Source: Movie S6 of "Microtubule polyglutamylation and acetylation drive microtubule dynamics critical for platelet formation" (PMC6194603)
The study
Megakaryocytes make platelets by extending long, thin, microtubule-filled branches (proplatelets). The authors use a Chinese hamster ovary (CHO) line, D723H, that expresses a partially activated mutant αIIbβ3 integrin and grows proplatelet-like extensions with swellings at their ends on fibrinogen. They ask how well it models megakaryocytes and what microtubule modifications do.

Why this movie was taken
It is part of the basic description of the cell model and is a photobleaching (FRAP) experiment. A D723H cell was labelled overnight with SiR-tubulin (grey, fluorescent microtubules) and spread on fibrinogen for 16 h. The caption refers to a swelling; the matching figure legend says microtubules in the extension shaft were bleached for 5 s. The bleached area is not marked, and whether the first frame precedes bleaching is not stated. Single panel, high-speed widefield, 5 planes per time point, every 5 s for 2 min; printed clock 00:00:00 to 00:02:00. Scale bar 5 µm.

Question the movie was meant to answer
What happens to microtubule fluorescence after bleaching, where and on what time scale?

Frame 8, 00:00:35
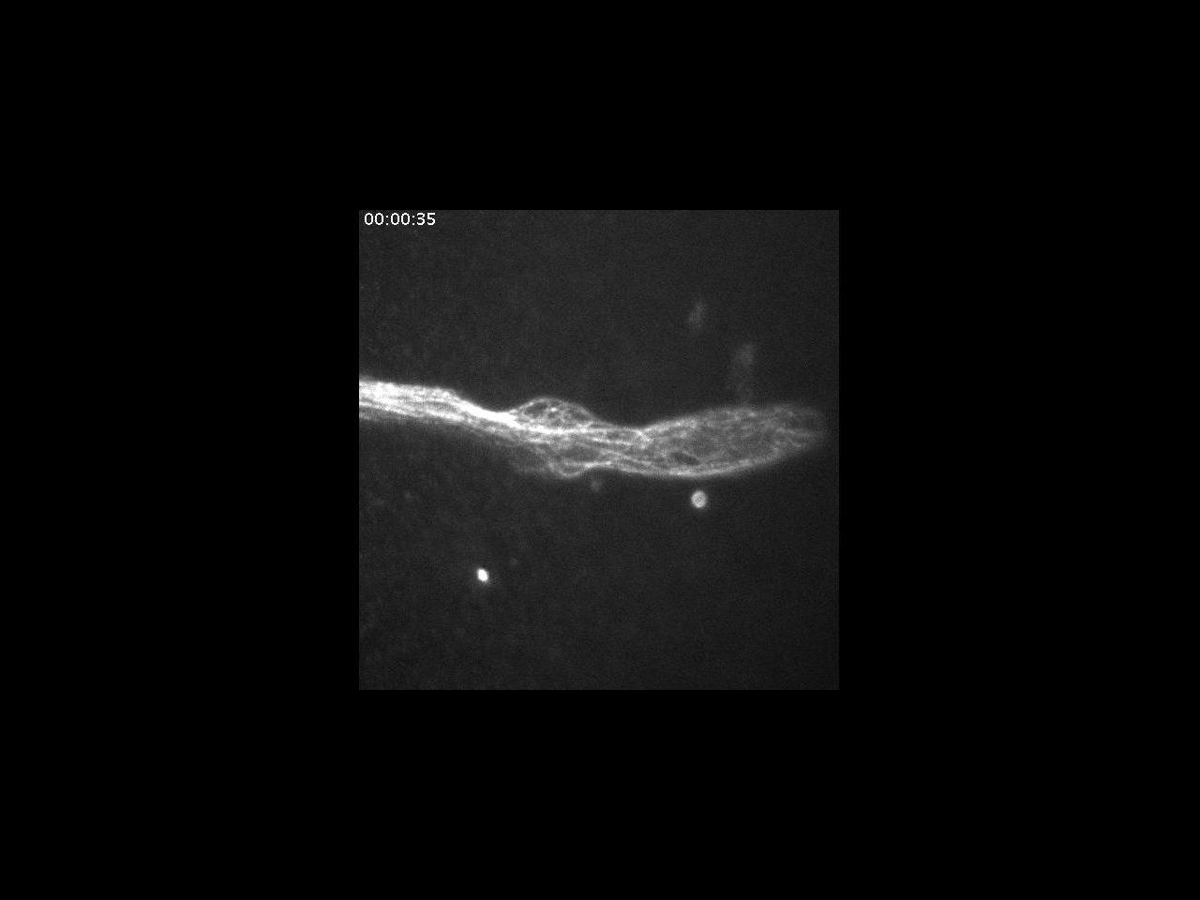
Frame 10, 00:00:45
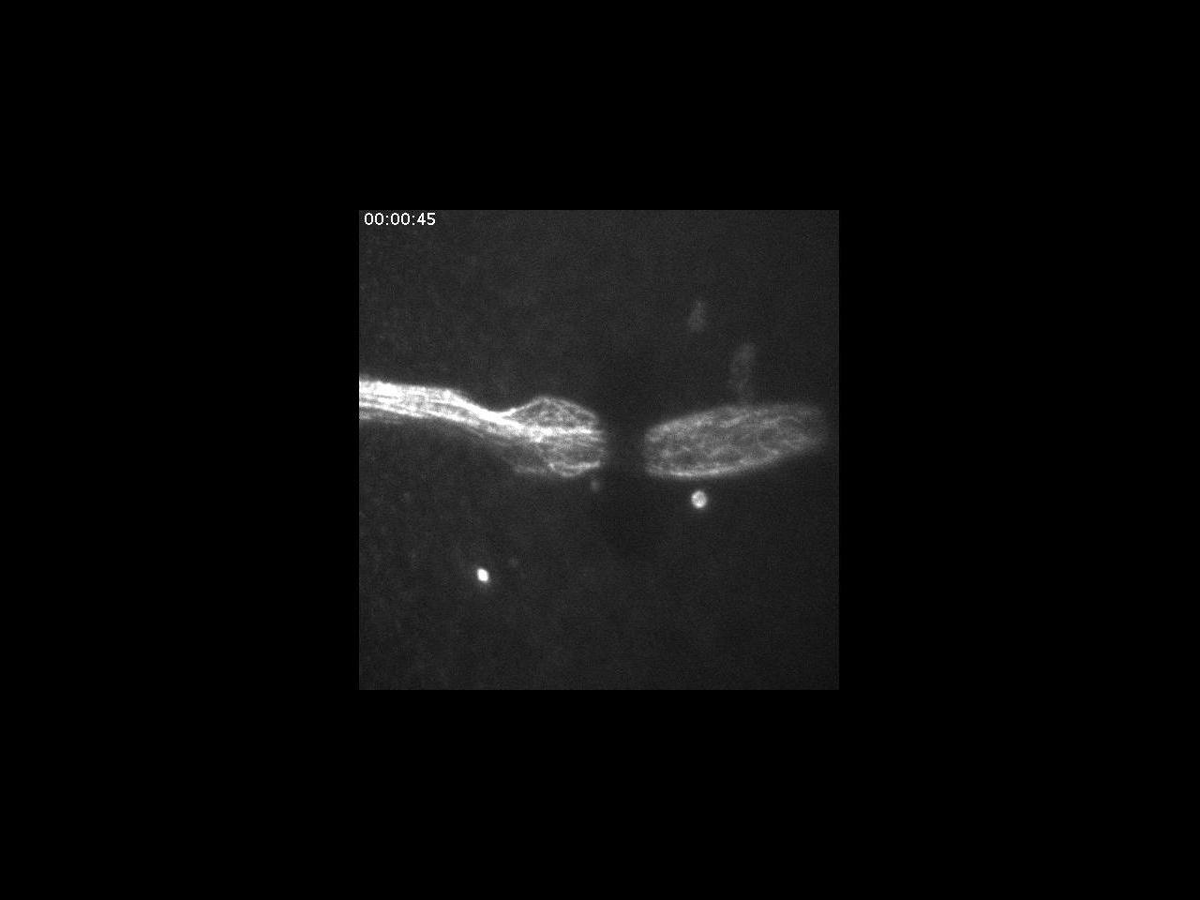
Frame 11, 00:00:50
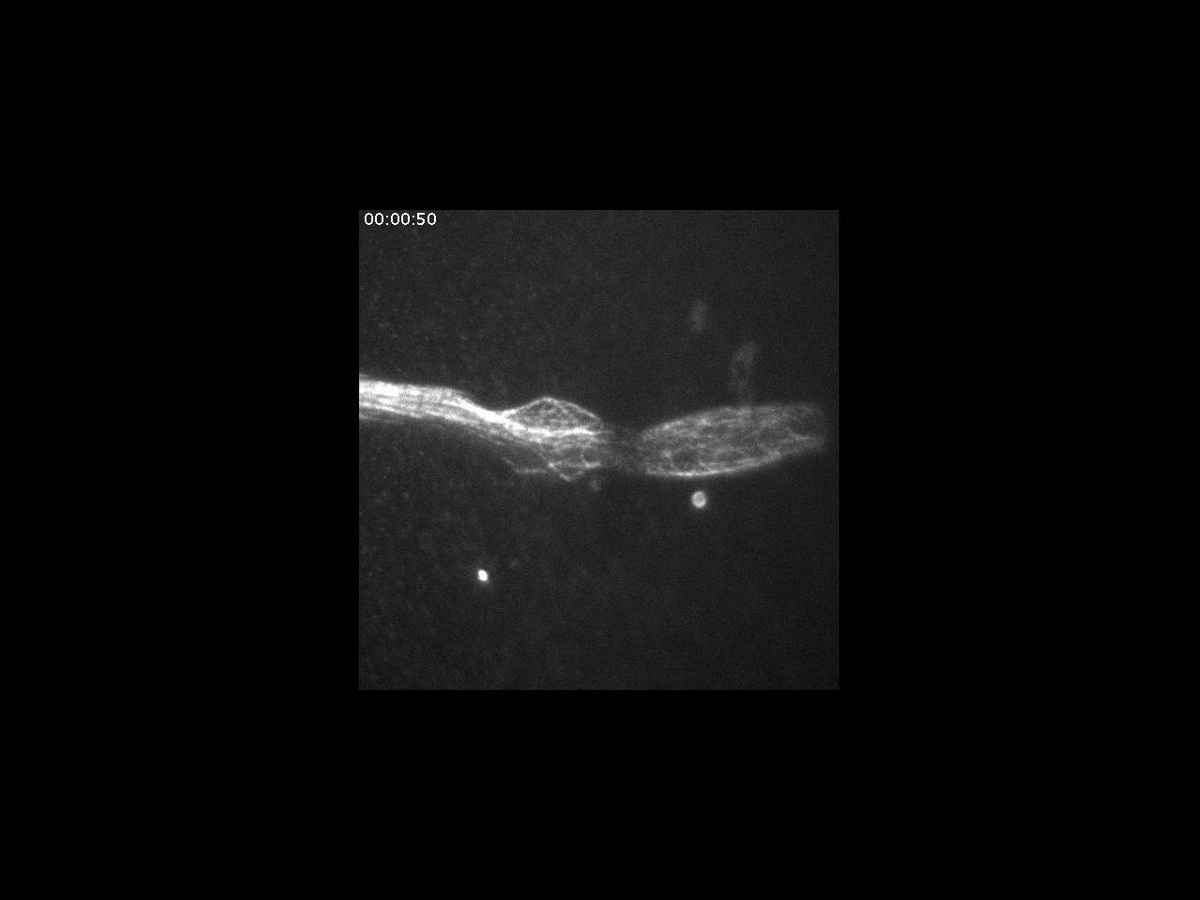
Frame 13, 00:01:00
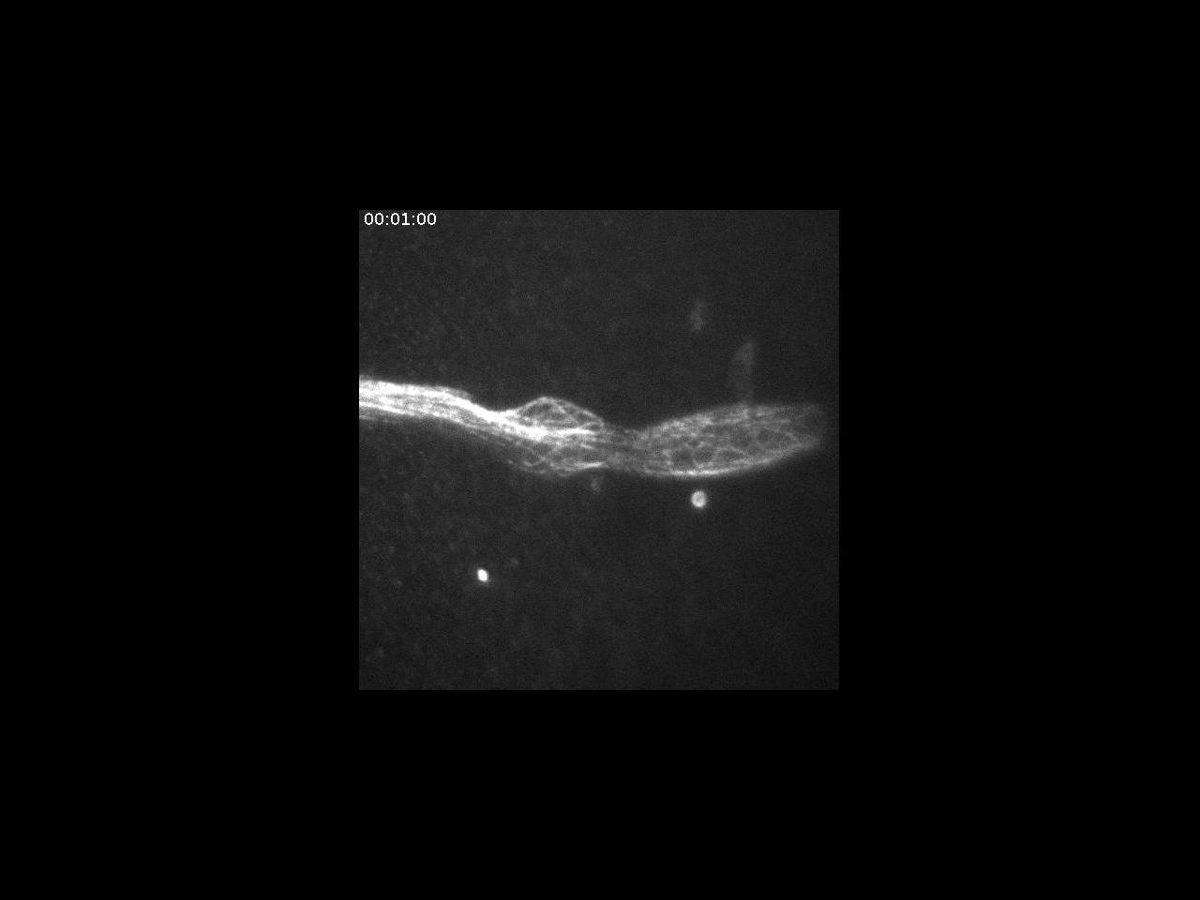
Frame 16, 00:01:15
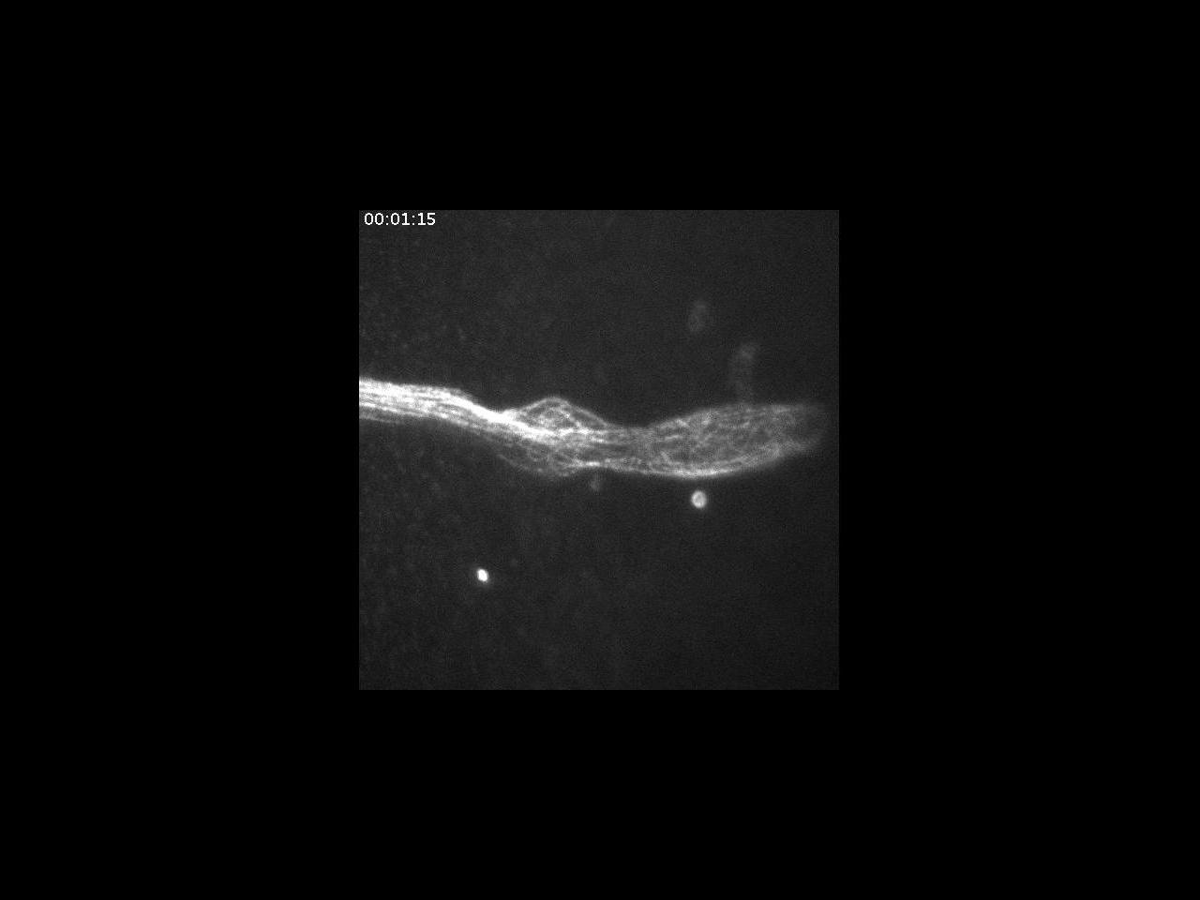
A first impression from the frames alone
SiR-tubulin signal returns almost evenly along a 4-5 µm gap, without a front moving in from either side. Seen: at 45 s the waist is dark across its full width. By 50 s a faint haze with lengthwise strands bridges it, the middle gaining about as much as the edges, and by 60 s filaments cross at about half their earlier signal. The band fades in place and does not narrow. Known: SiR-tubulin is a reversible taxane-based probe, so recovery can report dye exchange as well as microtubule movement. Inference: much of the early recovery is probably probe rebinding to microtubules that stayed put. Reading the half-time as a microtubule sliding or turnover rate could therefore overstate polymer dynamics. Fast filaments at about 0.4 µm/s or more, or reversible dye darkening, could also contribute.

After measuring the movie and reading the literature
Bleached microtubule glow returns evenly, without fronts
In the one cell filmed, microtubule glow in a bleached stripe of a platelet-like extension came back across the whole stripe at once, with a half-time near 20 seconds, which fits label being replaced in place; whether dye or tubulin was replaced was not tested.

This is one bleach event in one cell, and the tests that would identify the cause (covalently labelled tubulin, fixed cells kept in dye, a second stripe width) cannot be run from the movies. What follows is therefore firm about the pattern of recovery and cautious about its mechanism.

Extensions like these are thought to grow partly because microtubules slide past one another and partly because they keep growing. Moving microtubules should carry bright polymer into a bleached stripe from its sides, whereas replacement of subunits or dye should restore light everywhere at once.

The movie shows the second pattern. Bleaching leaves a dark band 4.9 µm wide. Five seconds later all six bins across it have regained 18-21% of their lost signal, and at 15 s 36-40%. The band grows shallower without narrowing and its total deficit shrinks. One uniform rate, with a half-time of about 23 s, fits 50 s of data to the noise; diffusion, simple ballistic motion or moving fronts fit two to three times worse. Any single early frame separates these models only weakly. The first reader's observation is confirmed with corrections: recovery at 60 s is nearer 40% than half, part of the first step is returning haze, and after about 30 s the shaft side leads, ending near 100% against 70% beside the swelling.

What is replaced is open. For dye rebinding: SiR-tubulin was loaded overnight with an efflux blocker, such probes bind reversibly, and the lower bundle's bright edge stays put for 15 s. Against it: two other strip edges shift toward the shaft; early structure resembles the old pattern less than unmoved filaments should (r 0.45 against 0.78 in 2D; several 1D comparisons also low); and published work reports little recovery for a sister probe and, by citation, SiR-tubulin. Growing plus ends run through a similar extension (51 tracks), so rapid local turnover remains possible, as does return of SiR from a dark state. I put in-place replacement of some kind at 0.85 and dye rebinding as its main source at 0.45.

The source paper prints six of these frames in Fig. 1e and says fluorescent tubulin is reincorporated within 5 s. It uses this as evidence of dynamic microtubules; no recovery curve, profile or dye control was found. The caution is fair but modest, because the paper's case for dynamic ends also rests on EB3 comets. What is added here is the evenness and the time scale, for this one cell.

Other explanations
1. Local microtubule turnover (about 0.28): unbleached subunits and dye built into new polymer throughout the gap. For: predicts even recovery; early structure matches the old pattern less than expected; plus ends move in S5 (51 tracks, 1 movie, median 0.18 µm/s by the movie bar; twice that if the figure's 10 µm bar is right). Against: most waist polymer would have to be replaced with a half-time near 20 s in taxane-labelled bundles (general knowledge, untested here). New microtubules along old bundles would restore the same pattern, so it is not excluded.
2. Reversible dark state of SiR (about 0.12). For: even recovery; background in the slit regains 46-70% of its dip in 5 s near the cell, and 26-83% over all bands with a clear dip. Against: cell recovery has no large fast step. The background rebound may instead be free dye or out-of-focus light.
3. Sliding or growth from the edges alone (about 0.08). For: a single 5 s step at 0.3-0.4 µm/s could look nearly even; two strip edges shift; the late shaft-side lead fits some inflow. Against: fits over all frames are poor (rms 0.105-0.172 against 0.058). Only simple speed distributions were tried. A minor late contribution is plausible.
4. Haze or processing artefact (main cause about 0.07, with other unlisted causes): explains part of the first step (0.24 falls to 0.19 after local background), not the 50 s course.

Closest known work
Nearest: PMC8609524 (opened, passages read). A taxane-HMSiR probe shows little recovery after bleaching in living and fixed cells, and the same is cited for SiR-tubulin; slow exchange is blamed on dense binding sites. Same probe family, opposite recovery; different illumination and cells.
PMC6194603 (source, opened): same frames; quick recovery reported and read as tubulin reincorporation; no spatial analysis found.
PMC12701065 (opened, passage read): taxane tubulin probes bind reversibly and need continuous presence; no FRAP passage found.
PMC6994698 (opened, passages read): SiR-tubulin compared with a covalent probe; no FRAP.
PMC10049219 (opened, passages read): taxane binding and residence; no usable cellular rate found.
PMC7589885 (opened, passages read): same CHO model; no FRAP passage found.
PMC5333183 (abstract only): spindle FRAP model read as microtubule kinetics.
From memory, not retrieved: earlier FRAP of fluorescent Taxol in microtubule bundles.
What is left as new: the spatial evenness and the roughly 20 s half-time for this probe in 1 living proplatelet-like extension, without a proven mechanism.

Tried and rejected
Saturation, drift and brightness normalisation as the main cause. Far versus local background: first step falls from about 0.24 to 0.19, evenness unchanged. Transport-only models. Pattern persistence: 2D below expectation early; 1D mixed, several frames below expectation, so it is not counted as support. Stationary edges: 1 of 3 strips only. Early centre-to-edge slope: about 2 SD, not relied on alone. EB3 speed: factor-of-two scale uncertainty because movie and figure bars disagree. No published cellular SiR-tubulin off-rate found.

